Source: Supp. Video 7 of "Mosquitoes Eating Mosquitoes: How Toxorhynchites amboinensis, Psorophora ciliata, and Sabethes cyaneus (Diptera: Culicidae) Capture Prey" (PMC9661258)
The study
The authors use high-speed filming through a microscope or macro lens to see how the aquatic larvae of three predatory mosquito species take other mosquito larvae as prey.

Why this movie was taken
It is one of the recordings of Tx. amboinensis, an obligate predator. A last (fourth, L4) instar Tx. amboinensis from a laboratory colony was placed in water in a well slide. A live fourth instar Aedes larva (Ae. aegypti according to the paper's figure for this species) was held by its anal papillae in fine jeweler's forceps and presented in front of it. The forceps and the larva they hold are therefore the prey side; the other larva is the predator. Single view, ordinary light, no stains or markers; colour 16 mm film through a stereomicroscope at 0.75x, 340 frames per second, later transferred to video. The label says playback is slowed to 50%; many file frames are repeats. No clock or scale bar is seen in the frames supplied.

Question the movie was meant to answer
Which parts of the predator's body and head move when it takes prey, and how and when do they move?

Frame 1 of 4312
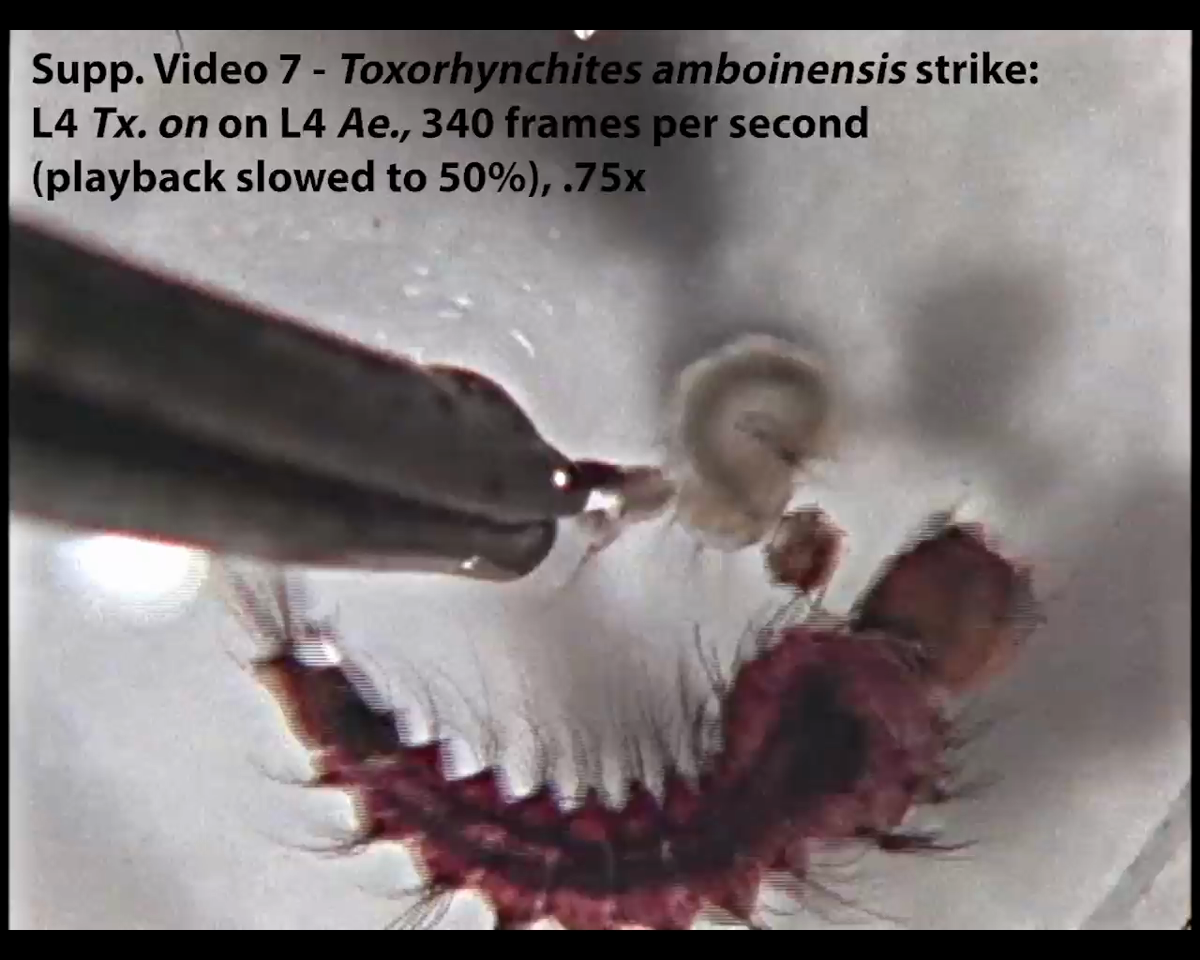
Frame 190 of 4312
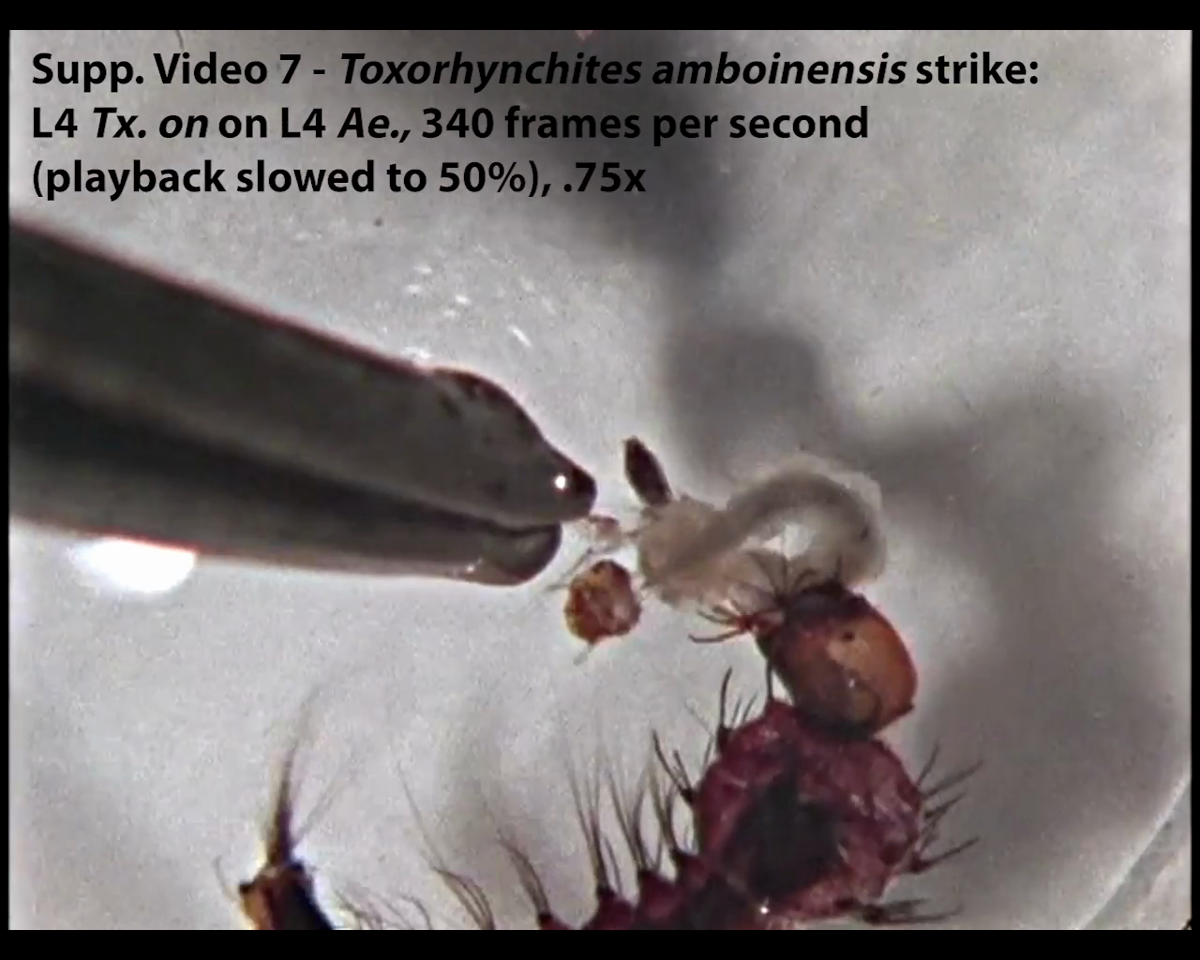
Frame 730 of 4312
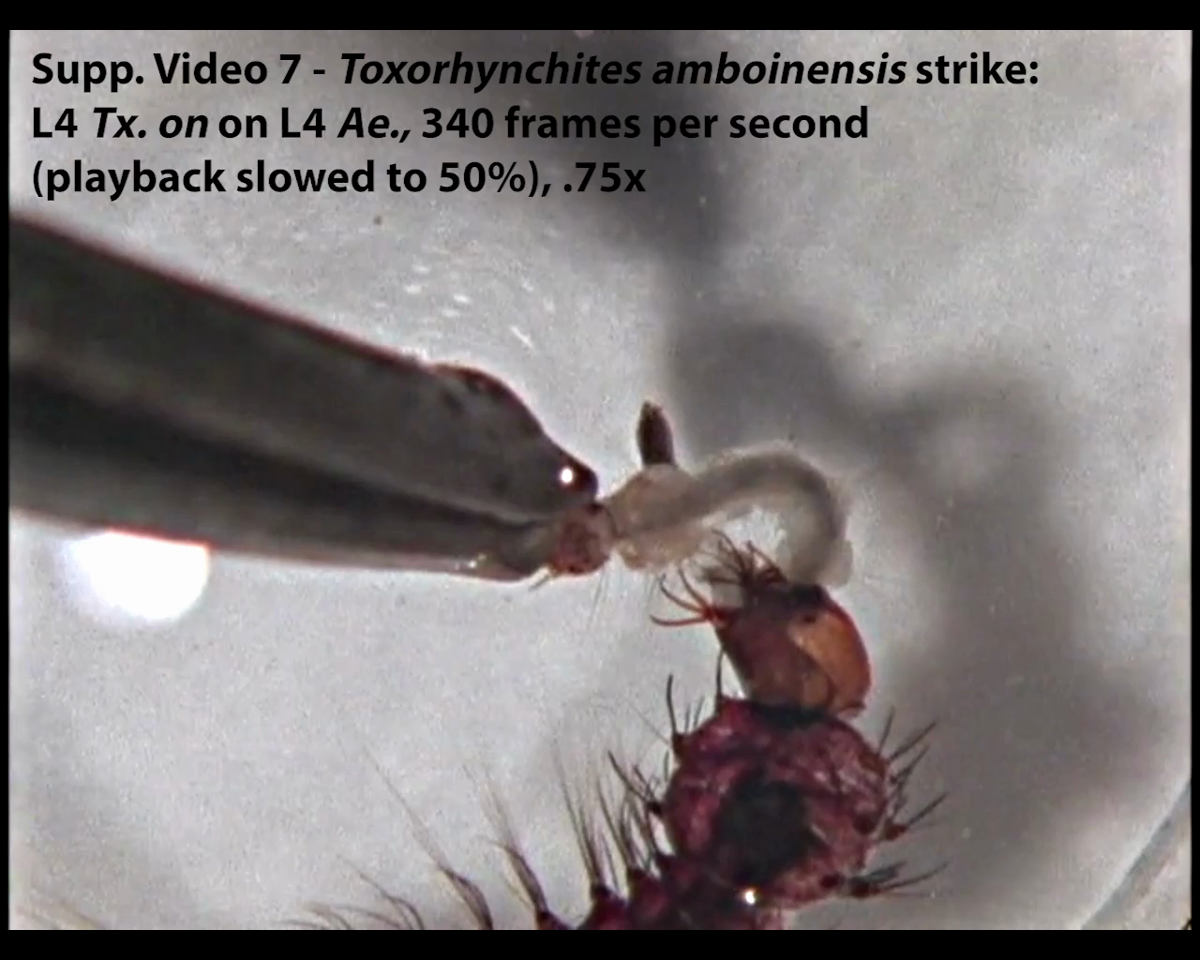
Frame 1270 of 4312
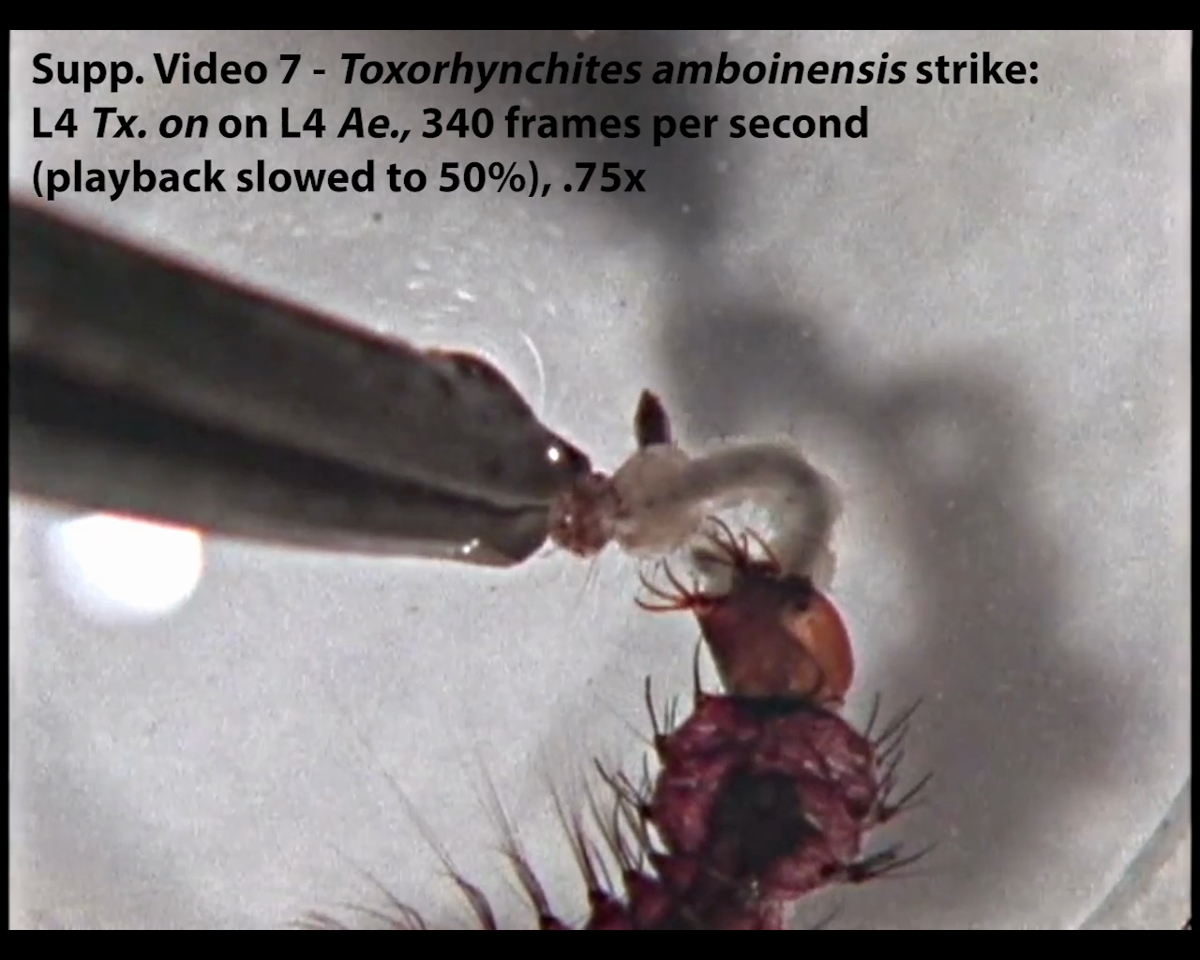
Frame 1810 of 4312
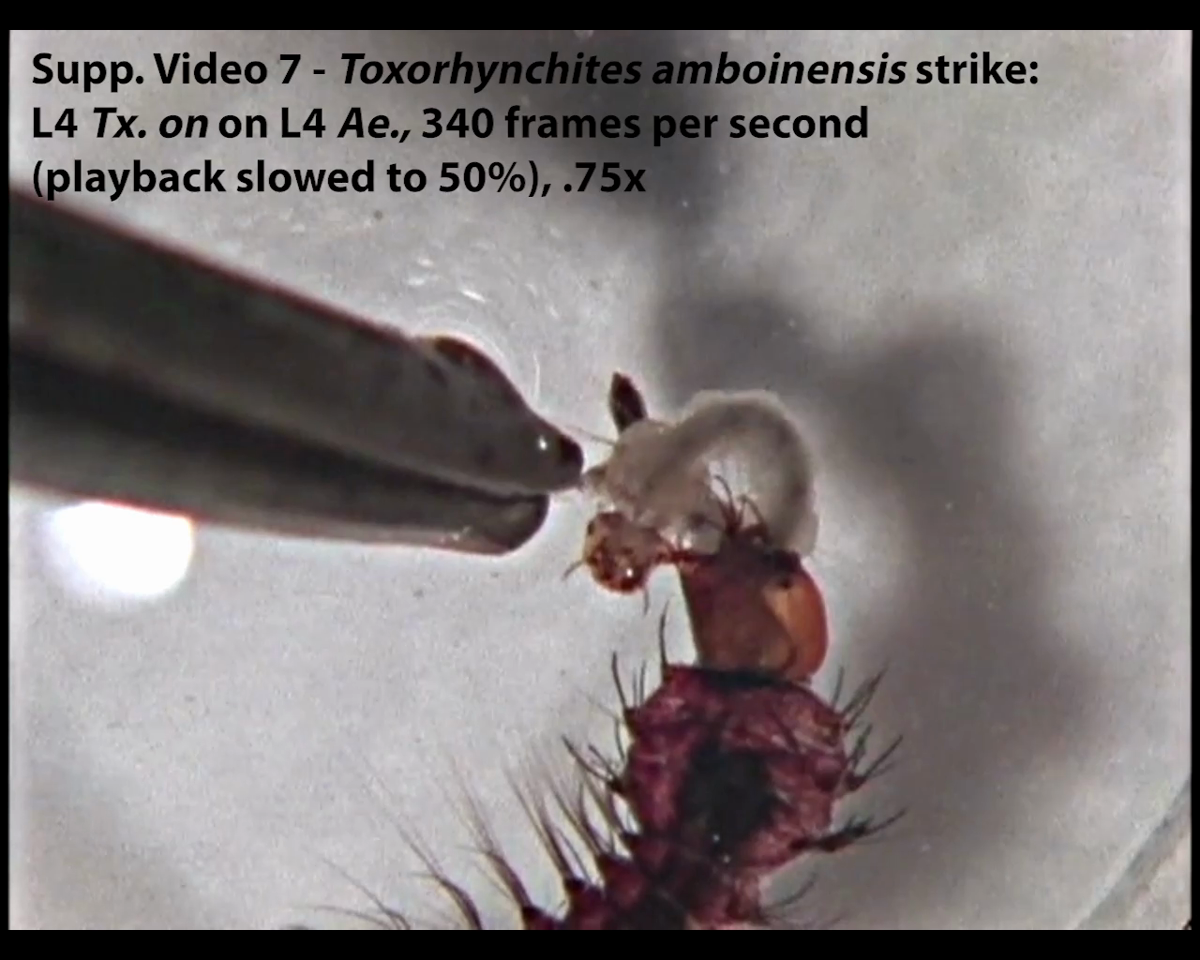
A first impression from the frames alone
The neck starts to retract while the abdomen is still tightly bent. Earlier notes record neck shortening from about 49 to 65 and the abdomen starting to unbend only as the head reseats, at 81 to 89. If bending simply pressurised the hemolymph and pushed the head out, relaxation should come first or together with retraction. The order suggests that neck retractor muscles overcome remaining pressure, or that pressure falls independently of body posture. The hydraulic explanation is proposed in related work; pressure is not visible here.

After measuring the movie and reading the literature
Neck shortens as the front abdomen lets go
In the two filmed strikes of an elephant-mosquito larva that show the abdomen, the stretched neck shortens while the body is still curled, but the front abdominal segments are already lengthening again by then, so the order does not show the neck being pulled in against a still-squeezed abdomen.

A Toxorhynchites larva strikes by shooting its head forward on an extended neck. The authors attribute this to fluid pressure made by constricting the front abdominal segments. The first reader saw the neck shorten while the abdomen was still tightly bent and argued for neck muscles overcoming remaining pressure, or pressure falling whatever the posture. Pressure, volume and muscle activity cannot be measured here, and only two strikes show neck and abdomen together.

Half of the observation holds. The head-thorax gap is near full length at 33 and 49, about 70% closed at 65 and closed by 81. The body is still strongly curled at 65: the siphon-to-thorax distance is 391 px against a minimum of 383 at 49. But it is already opening, with 23% of the 49-to-97 change done. The claim that opening starts only at 81-89 is therefore wrong. Segment spacing says so more clearly: the concave path along front and middle notches grows from 113 to 140 px in that same step, 40% of its change, in 23 of 24 reruns of the tracking. Tail-side spacing shrinks from 99 to 83 px by 97, which helps keep the body curled.

Some results go the other way. In this strike the neck does finish before the segments, one sub-path shortened with one window size, and a second tracking chain and a hand reading gave different bend values at 65.

Supplementary Video 6 is the only other testable strike. There too the neck shortens while the body stays curled. The front interval CD reaches 48 px by 153, its late length being 46, while neck membrane remains visible to 189-205. So the neck finishes first in one of two strikes, and there is no fixed order from which to infer retractor action. Failed tracks at 123 and 107 leave the start of release in S6 unknown. Psorophora extends its neck with a nearly straight body, so whole-body bending is not needed for head propulsion in that species; I did not measure it.

The source text passages I read do not state this timing. Figure 5 omits the decisive images of this strike, Figure 7 draws compression ending while the neck is still out, and Figure 8 shows no abdomen. In phantom midge larvae, antennae are thought to be raised by pressure and are pulled back by a muscle, so muscle is plausible here, but elastic recoil fits as well.

What is left as new is descriptive: contraction may shift tailward during recovery, seen in two of two strikes but weakly in S6, where tilt could contribute. Flat view, blended frames, hand-placed starts and inferred timing limit it.

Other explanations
(a) Neck retractor muscles against residual pressure. For: in the main strike the neck closes by 81 while segments are still lengthening at 97; the Chaoborus antenna is thought to be raised by pressure and is pulled back by a muscle. Against: no residual pressure shown; in S6 CD reaches its late length by 153 with the neck still exposed. Untested. 0.5 that muscle takes part; 0.2 that it works against substantial pressure.
(b) Elastic recoil of neck membrane as pressure falls: fits equally; untested; not exclusive, 0.4.
(c) Prey-anchored head with the thorax moving. The tracked thorax moves 21 px sideways between 49 and 97 while the forceps move 1 px. My earlier wording 'a few px' was wrong. The head moves the same way (850 to 876 in x) and down 29 px toward the thorax, so this does not by itself close the gap. 0.2.
(d) Projection or tilt: may explain 39.5 to 44 px at 49, and part of the S6 midline change (t1-t2 78 to 71 to 79 px); not closure to 0. 0.15.
(e) Blended frames: a lead of one image is not secure; 0.3 for the neck lead in the main movie.
(f) 'Pressure falls independently of posture': compatible with a curled body, but pressure is not visible; cannot tell.

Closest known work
PMC9661258 (opened, the source): nearest. Same strike, pressure-driven head propulsion, front-segment constriction, and a diagram with compression released while the neck is out. It has no time course of segment spacing during recovery; that is what is left as new.
PMC6430396 (opened around key words): Chaoborus antennae, likely raised by hemolymph pressure and retracted by a muscle; other structure, no abdominal timing.
PMC9076836 (abstract only): fly-larva jumping; different act.
Linley 1990 (not opened, as quoted in the source): internal pressure extends the Toxorhynchites head.
Searches in checks found no paper timing neck retraction against abdominal relaxation.

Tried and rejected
Whole head/body colour segmentation failed. Column-wise notch detection leaked into dark body and was used only as a rough x check. Tracking from 121 merged N1 with N2 and is not used for segments; its different chord is reported. Tracks into main 25 and S6 C/D at 123 and 107 failed. Main cadence is aliased. My earlier statements that the overall bend had not begun to open at 65, and that the thorax moves only a few px, were corrected by a check. S8 has no abdomen in view.

